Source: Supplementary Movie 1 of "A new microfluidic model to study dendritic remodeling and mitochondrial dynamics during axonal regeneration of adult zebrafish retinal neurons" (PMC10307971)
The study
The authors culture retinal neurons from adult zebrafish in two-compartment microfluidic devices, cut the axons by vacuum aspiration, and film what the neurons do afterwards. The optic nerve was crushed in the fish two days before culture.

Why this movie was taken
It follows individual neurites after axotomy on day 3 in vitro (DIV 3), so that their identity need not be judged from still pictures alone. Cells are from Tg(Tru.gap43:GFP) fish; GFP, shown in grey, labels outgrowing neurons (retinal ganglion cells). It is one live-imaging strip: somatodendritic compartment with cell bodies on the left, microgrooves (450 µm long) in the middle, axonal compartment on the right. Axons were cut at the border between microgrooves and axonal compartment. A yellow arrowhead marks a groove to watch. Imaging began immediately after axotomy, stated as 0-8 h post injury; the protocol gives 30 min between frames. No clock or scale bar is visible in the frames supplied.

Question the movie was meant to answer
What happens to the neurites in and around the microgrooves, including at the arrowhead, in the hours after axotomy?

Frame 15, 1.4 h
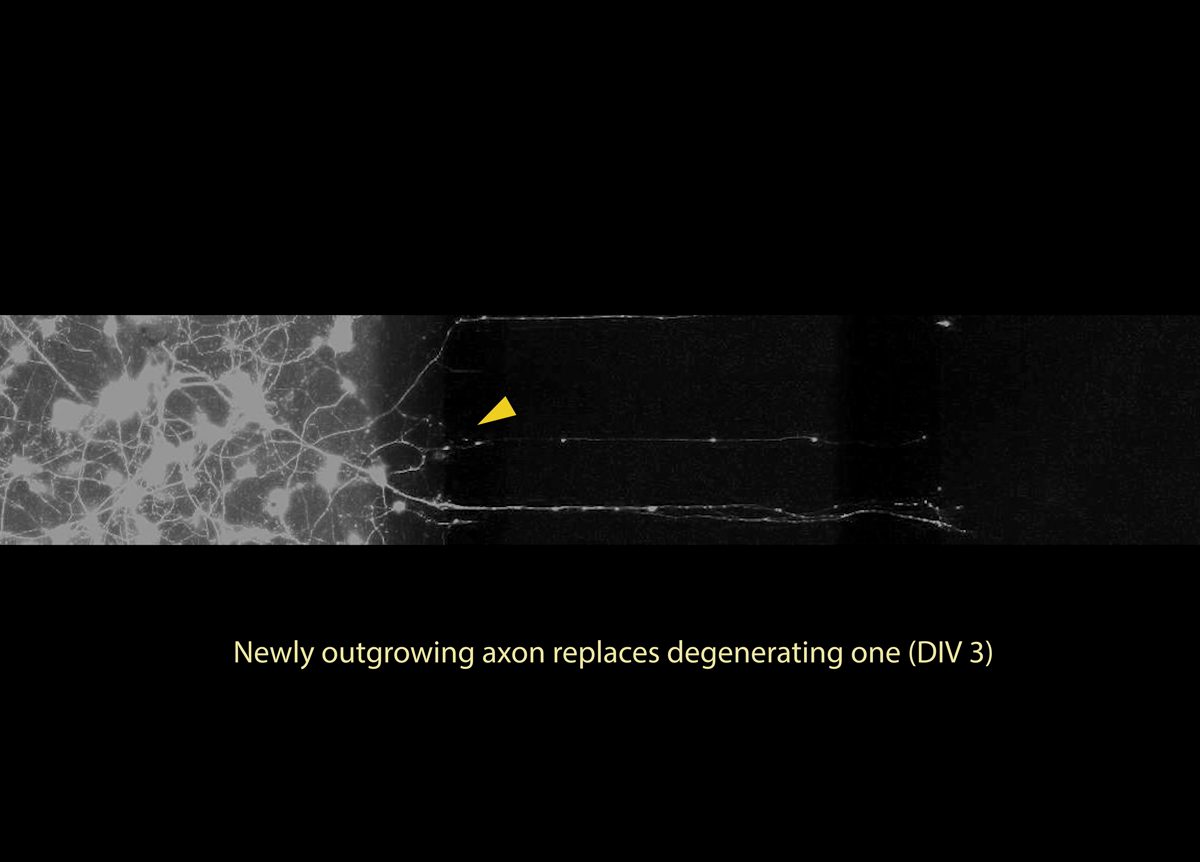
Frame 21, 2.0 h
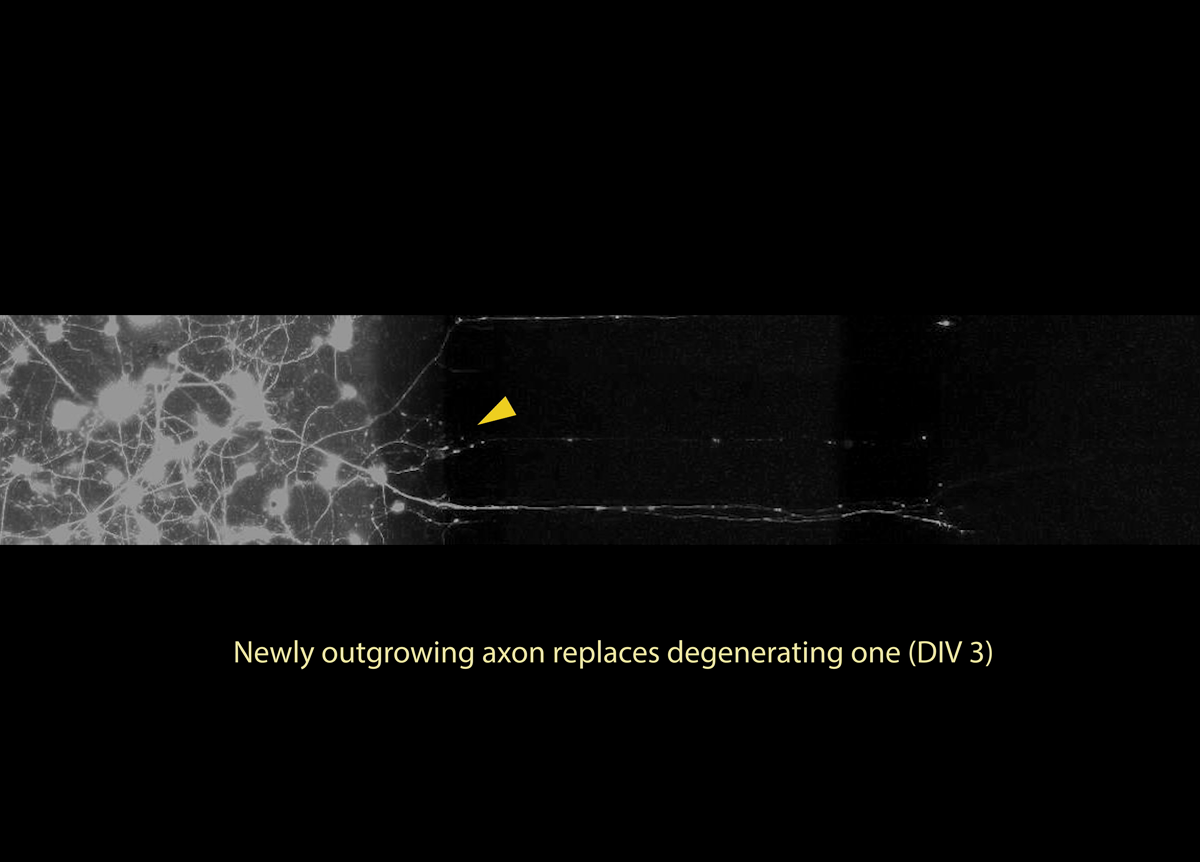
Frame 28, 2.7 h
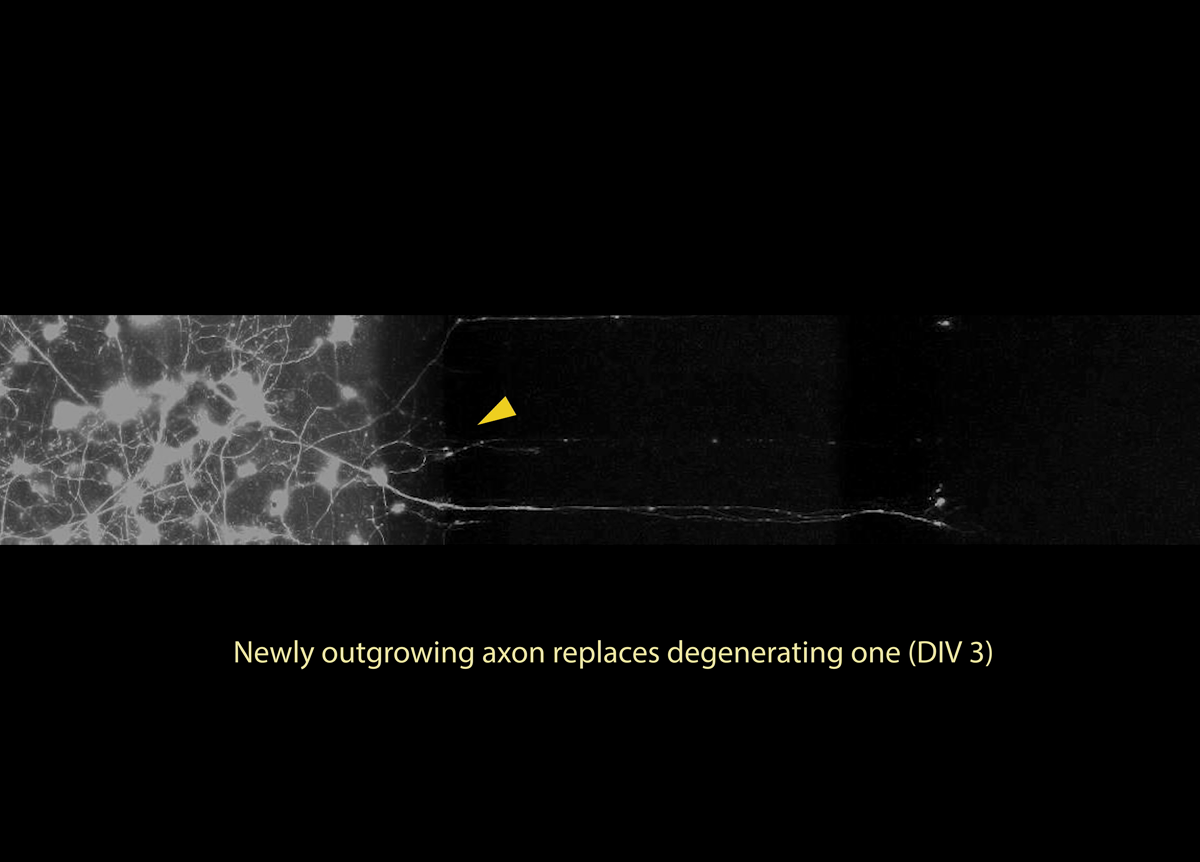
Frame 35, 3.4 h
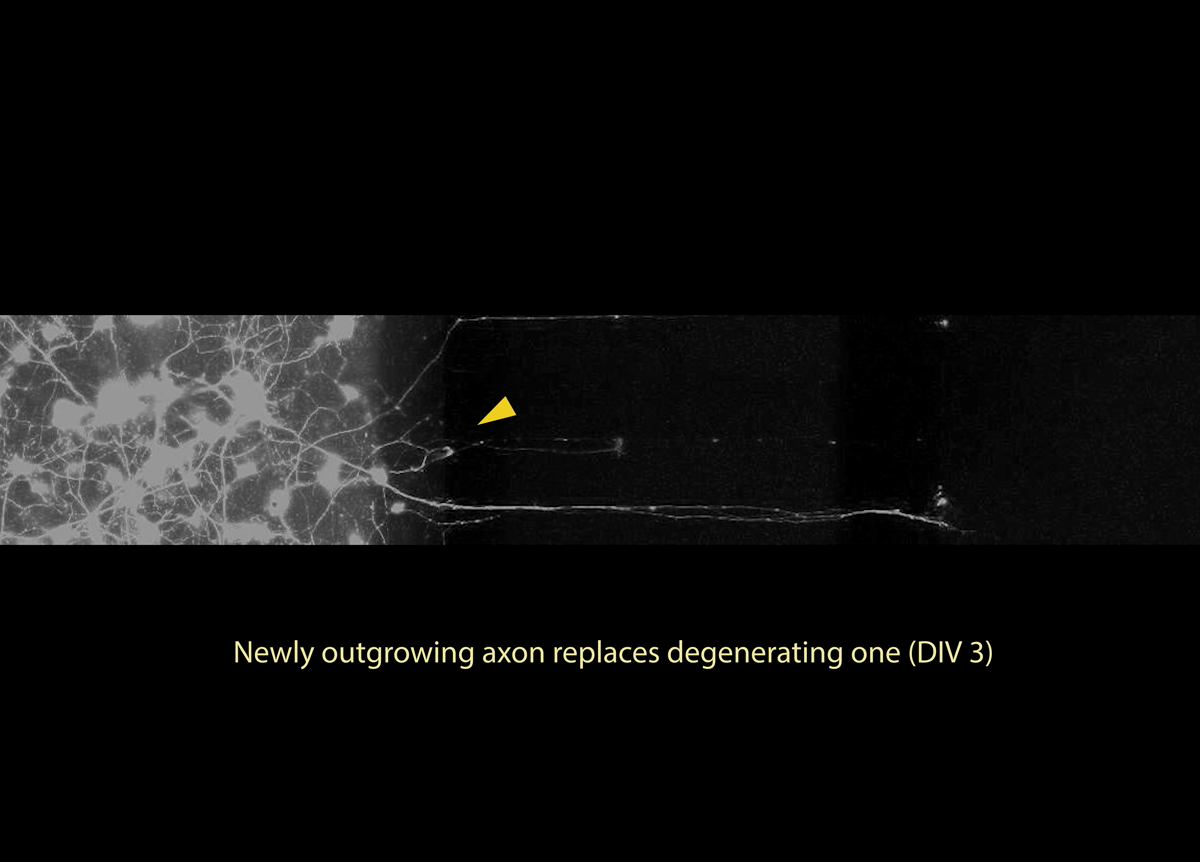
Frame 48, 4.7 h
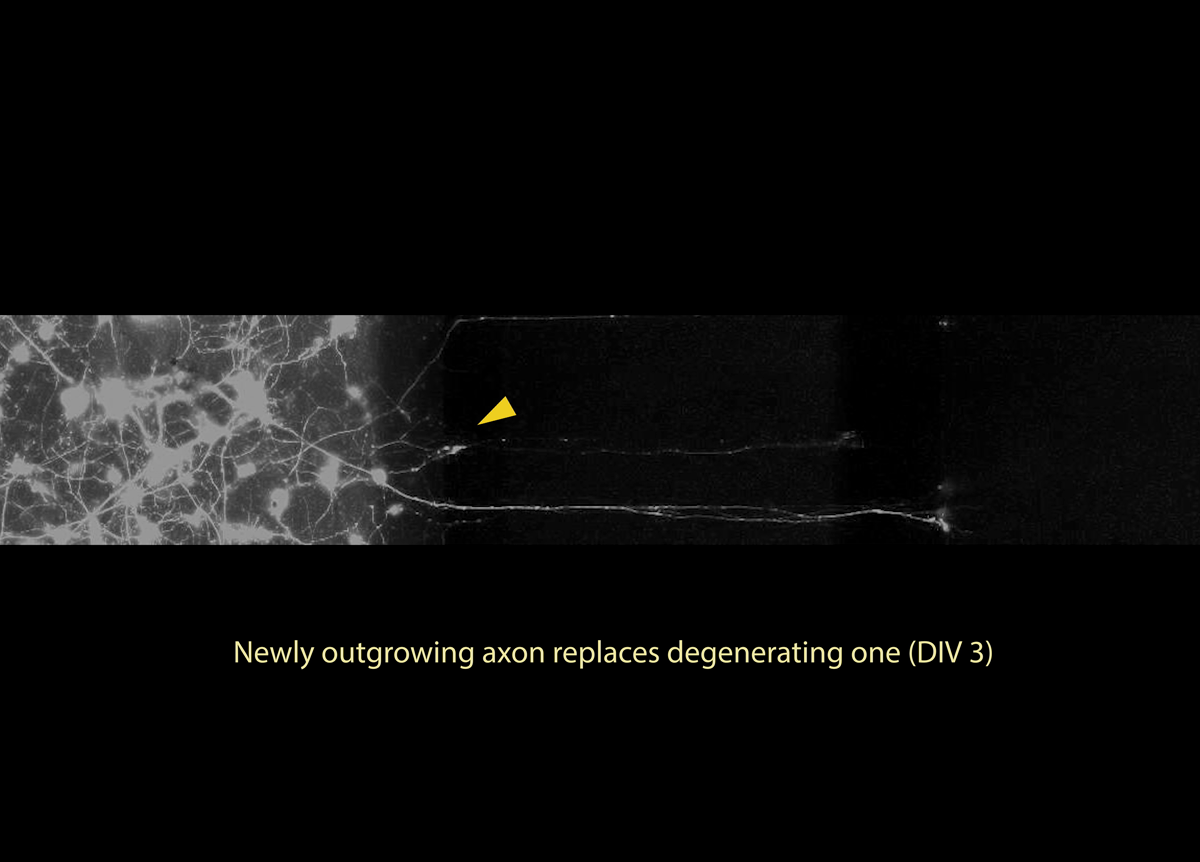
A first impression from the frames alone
Injured axons accumulate label in bulbs at the border while a newcomer passes the same level. Frames: the cut bundle stays continuous, its splayed tips condense into two bright bulbs, and only one faint process reaches about 45 µm beyond. The newcomer crosses the border level in a nearby groove and keeps growing. Inference: label reaches the bulbs but is not converted into length, so the block may lie in the injured tips, for example in disordered microtubules, rather than in delivery or in the medium. Local debris at that groove exit is an alternative.

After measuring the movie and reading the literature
Cut axon ends form bulbs and stay put
In one channel of one movie, cut fish retinal axons swell into shifting bright bulbs at the channel exit and barely advance while another axon nearby grows past; the paper already calls such cut axons 'static', and why they stop is not tested.

What cannot be tested comes first. No microtubule, actin or cargo label was used, images are 30-40 min apart, there is no frame from before the cut, and the uncut axon used another groove. The proposal of a microtubule block in the tip is therefore neither supported nor refuted.

What is seen is one groove exit in one movie. Of 83 frames, 13 are distinct. GFP at the exit rises about five-fold overall, without drift or gain change, and also in area measured below clipping. The shaft stays continuous. The bulbs begin at frames 28-33, not 15; they shift, dissolve and re-form. Two faint processes cross the border: an early one of about 29 µm that fades and a later one of about 47-50 µm that stalls. One newcomer grows about 190 µm beyond the border.

Several measurements go against the reader's account. After image 5 the bulbs gain no more than the shaft: the ratio is 0.50 then and 0.50 at the end. In Movie 5, filmed after the same injury, two bulbs sit at the border from the first image; one dims by 25%, the other stays level, and one slips back about 10 µm. So bulbs recur, but accumulation is seen at 1 of 3 sites. At the top exit of Movie 1 the spot fades. In uninjured Movie 4 the same count finds none, but scaling and age differ.

I favour ordinary end bulbs on axons the paper would call static or late (about 60%). Tips climbing or following the wall are a serious rival (about 40%, may coexist): the bulbs are hazy, and axons along this wall appear in Figures 5B, 6 and S4B. In Movie 5 an axon leaves a groove marked as regenerating beside a persisting bulb. At that single exit neither medium nor exit was a complete block, though it may be a different axon.

The paper names and counts static axons, about 15%, and shows them in Figures 5A, 6, S4B and Movie 5. I found no account of bulb dynamics in the passages read. The nearest paper I opened filmed cut rat cortical axons forming motile GFP bulbs within 1-3 h, with regrowth or failure; another links bulbs to an imbalance of vesicle supply and microtubule growth. What is left is a zebrafish example at one exit. I score it low. Pre-cut frames, focus stacks and a tip marker in single axons would decide between the readings.

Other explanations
Rivals may coexist, so figures do not sum to one.
1. Growth cones or branches climbing or following the chamber wall, partly out of focus (about 40%). FOR: haze, vertical stacking along the border, stalk curving to the wall in late frames; axons along this wall and a U-turn in Figures 5B, 6 and S4B. AGAINST: the upper bulb in frames 30-43 is compact. Untested: no z-stack.
2. Late regrowth after filming (about 30%). FOR: staggered starts; in Movie 5 an axon leaves a bulb-bearing, green-arrowhead groove hours later. AGAINST: nothing in Movie 1 shows it; bulb axon and growing axon in Movie 5 may be different axons.
3. Debris or severed stump (about 20%). FOR: beads at frame 3; fading spot at the top exit; the green-groove bulb in Movie 5 dims by 25%. AGAINST: the Movie 1 site brightens and gains a stalk.
4. Gain, drift or display artefact (<5%). AGAINST: checks.
5. Microtubule disorder in the tip as the block: untested, no evidence for or against.

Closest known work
Nearest opened: PMC5779230. Cut GFP-labelled rat cortical axons form usually motile bulbs in 1-3 h, then regenerate, sprout ectopically or fail; mature culture environment excluded as the cause of regrowth decline. Same: GFP-filled bulb, timing (in Movie 1 only), mixed outcomes. Differs: rat embryonic neurons cut singly, against adult zebrafish RGCs cut by vacuum.
PMC10307971 (source, opened): static and newcomer classes in the same device; bulb dynamics not found.
PMC6546251 (opened in part): imbalance of vesicle transport/exocytosis and microtubule growth stalls neurites and makes dystrophic bulbs, by model and siRNA in rat cortical neurons; no axotomy.
PMC7347967 (opened in part): review of the cytoskeleton at injured axon tips.
PMC11285198 (opened by keyword only): no bulb passage found.
Left as new: only a zebrafish RGC example, one exit with brightening, beside one newcomer.

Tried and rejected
Drift, gain and clipping as the cause of the Movie 1 rise: rejected. Repeated frames: reduced to 13 images. Continued selective loading of bulbs: not supported after image 5 (ratio 0.50 to 0.50). Build-up as a repeatable event: fails in 2 of 2 Movie 5 bulbs. Bulb motility as a repeatable event: one of two Movie 5 bulbs slips back, the other shows no net move. First faint-process detector used control rows crossed by the newcomer; redone. Misplaced ROI on the red-arrowhead bulb; replaced by tracked blobs. Early newcomer tip positions misplaced; only late ones used. Movie 4 absence is moderate evidence: display scaling differs, few axons cross, and it is DIV 2, not DIV 3. Cargo delivery and same-exit newcomer test in Movie 1: cannot be run.

